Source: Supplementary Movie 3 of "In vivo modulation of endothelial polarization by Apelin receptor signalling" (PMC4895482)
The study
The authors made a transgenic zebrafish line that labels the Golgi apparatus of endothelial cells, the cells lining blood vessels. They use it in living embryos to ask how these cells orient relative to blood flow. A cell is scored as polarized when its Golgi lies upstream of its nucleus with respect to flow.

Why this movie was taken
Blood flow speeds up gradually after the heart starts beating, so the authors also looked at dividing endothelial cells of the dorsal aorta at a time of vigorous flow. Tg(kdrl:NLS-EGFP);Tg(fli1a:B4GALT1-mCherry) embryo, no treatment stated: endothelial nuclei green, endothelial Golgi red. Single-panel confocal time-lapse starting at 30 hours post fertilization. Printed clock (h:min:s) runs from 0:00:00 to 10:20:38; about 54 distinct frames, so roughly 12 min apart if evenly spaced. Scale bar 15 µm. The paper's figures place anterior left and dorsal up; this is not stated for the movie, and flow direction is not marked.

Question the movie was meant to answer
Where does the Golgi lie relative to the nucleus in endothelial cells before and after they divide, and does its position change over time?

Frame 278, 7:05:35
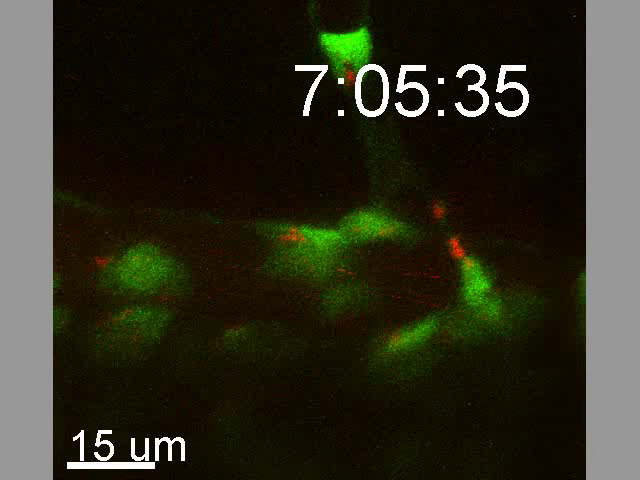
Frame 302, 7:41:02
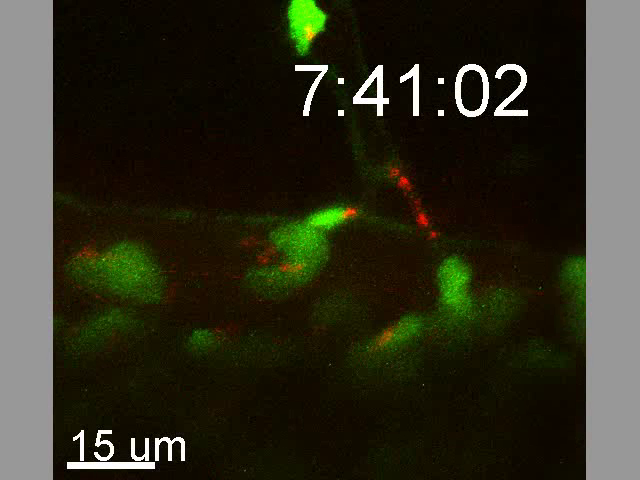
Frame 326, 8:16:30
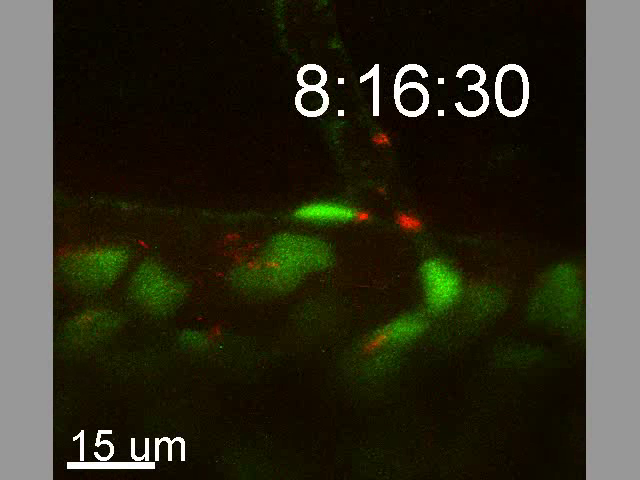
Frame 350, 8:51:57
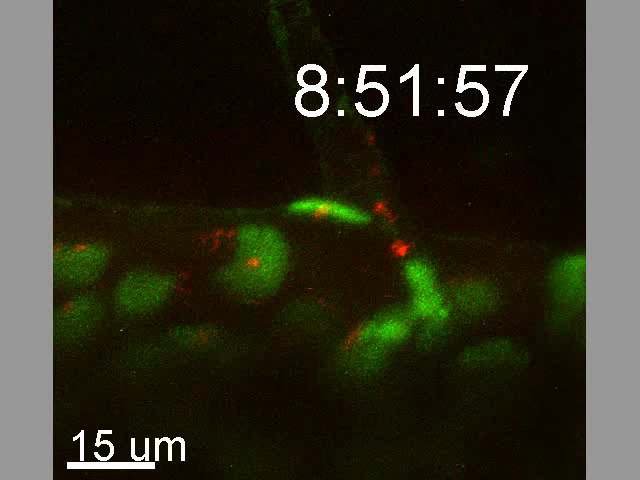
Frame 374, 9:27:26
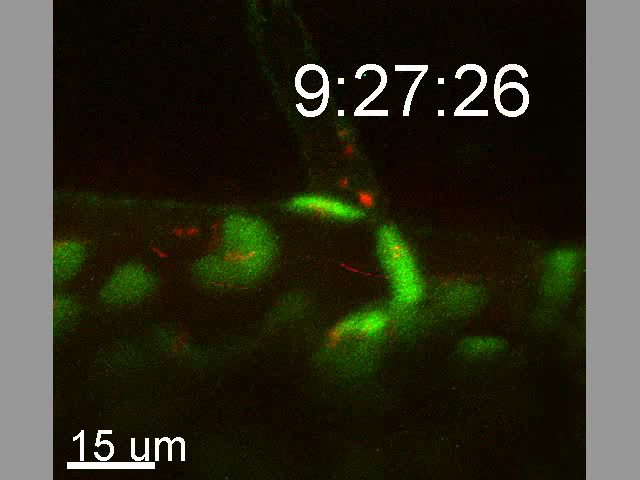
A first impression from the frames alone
A daughter rebuilds its Golgi on the presumed downstream side, then takes over two hours to reverse. Seen: before division the mother's Golgi lies mid-nucleus or headward. The tailward daughter's first compact Golgi (7:23) is at its tailward tip. It stays there at 7:41, 7:58 and 8:16, lies toward or at mid-nucleus from 8:34 to 9:27, and is headward from 9:45 to 10:20. Inference: the initial orientation fits inheritance from the spindle pole, and a slower process then overrides it. The delay of about 2 h 20 min, with a stop at mid-nucleus, suggests that reorientation is stepwise. Limits: one daughter, flow direction not marked, and no flow control.

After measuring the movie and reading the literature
Daughter cell's Golgi forms downstream, then moves upstream
In both dividing artery-roof cells that could be followed, the tail-side daughter first had its Golgi at the downstream end of its nucleus and moved it past the middle to the upstream side over more than two hours, a reversal the authors already show for one of these cells.

What is not tested comes first. No movie stops blood flow after a division, none marks the centrosome, and flow was not measured in the second case below. Cause and mechanism are therefore inferred.

The event itself is real. In the main movie (36 distinct images) the roof cell's Golgi was headward of centre in 22 of 23 images before division and never clearly tailward, although 14 of 23 were close to the middle. After mitosis (two lobes at 7:05) the tailward daughter's Golgi sat at its tailward end in 5 of 5 images (7:23 to 8:34), near the middle in 3 of 3 (8:51 to 9:27), and headward in 3 of 3 (9:45 to 10:20).

It repeats once. I first missed a roof division in Movie 1 because my crop removed the roof; a new crop found it. Its tailward daughter went from +0.51 to three values near -0.08 and then -0.45, 209 min after the two daughters were first seen. Its headward daughter was headward in 5 of 5 images. So 2 of 2 tailward daughters start tailward, and 3 of 3 daughters scored begin with the Golgi at the outer end.

Some measurements cut against a simple story. An undivided roof cell in Movie 1 had a clearly tailward Golgi in 7 of 9 images and then a central one, so tailward placement is not special to division. A pause near the middle occurred in 2 of 2 daughters, but the undivided mother was also often central, so a distinct step is weakly supported. When drift is corrected against deeper nuclei the nucleus moves tailward more than the Golgi moves headward; in raw coordinates it is the reverse. What moves is undecided.

The most likely reading is outer-end reassembly followed by repolarisation under flow. Head-to-tail flow is drawn by the authors on the main cell, and aortic cells lose polarity when the heart is stopped, but these are not post-division tests.

The source paper already has this. Supplementary Fig. 3e shows the same daughter at 7:23, 7:58, 9:27 and 9:45, and Fig. 3f(ii) draws the flip. The text gives 105 min for most daughters. What remains is small: both cells here took longer (142 to 160 min and about 209 min), the Movie 1 division is not marked in Supplementary Fig. 1, and the 0:00 panel of Fig. 3e appears to show a cell one vessel headward of the true mother. Searches found no separate report.

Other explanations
1) The nucleus slides tailward past a slower Golgi (drag, as in PMC3798183): about 40% as a contribution. For: deep-reference drift correction gives nucleus 43 px tailward, Golgi 14 px headward. Against: raw coordinates give the opposite, and the reference nuclei may themselves migrate. Undecided.
2) Migration, junction remodelling or ordinary wandering reverses the Golgi without flow guidance: about 30%. For: the undivided Movie 1 cell goes tailward for hours and then central; a vessel base reaches the main-movie daughter near the end. Against: the mother was never clearly tailward (0 of 23).
3) The tailward clump belongs to another cell: about 4%. The vessel Golgi stays separate, the authors' rendering assigns the clump to this daughter, and the pattern recurs in Movie 1.
4) Focus, bleaching or splicing artefact: under 3%. Even sampling; Golgi peak 134 to 245 throughout.

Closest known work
PMC4895482 (opened): nearest; same cell, same times, same model. Left over: the unmarked Movie 1 division as a second case, times of 142 to 209 min in 2 of 2 cells against '105 min' for most, and the 0:00 panel mismatch.
PMC3798183 (opened): cultured endothelium under shear, Golgi gradually upstream, proposed nuclear drag; no divisions in the passages read.
PMC8834581 (opened): review; Golgi clusters associate with the two centrosomes at G2/M and re-form in each daughter; no flow.
PMC4610218 (opened, passages only): zebrafish endothelial division, lumen and junctions; no Golgi result in those passages.

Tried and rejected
My earlier statement that no other movie had a followable division was wrong: the first survey of Movie 1 cropped out the roof, and a re-crop found one. Automatic windows caught a vessel Golgi at 9:27 (+0.9) and a neighbour's clump before division; replaced by hand boxes. Drift correction to decide whether Golgi or nucleus moves was reference-dependent, so inconclusive. The headward sister in the main movie was not scored. Movies 2 and 4 and the rest of the main movie were surveyed; no further separable roof division recognised. Searches found no separate report.

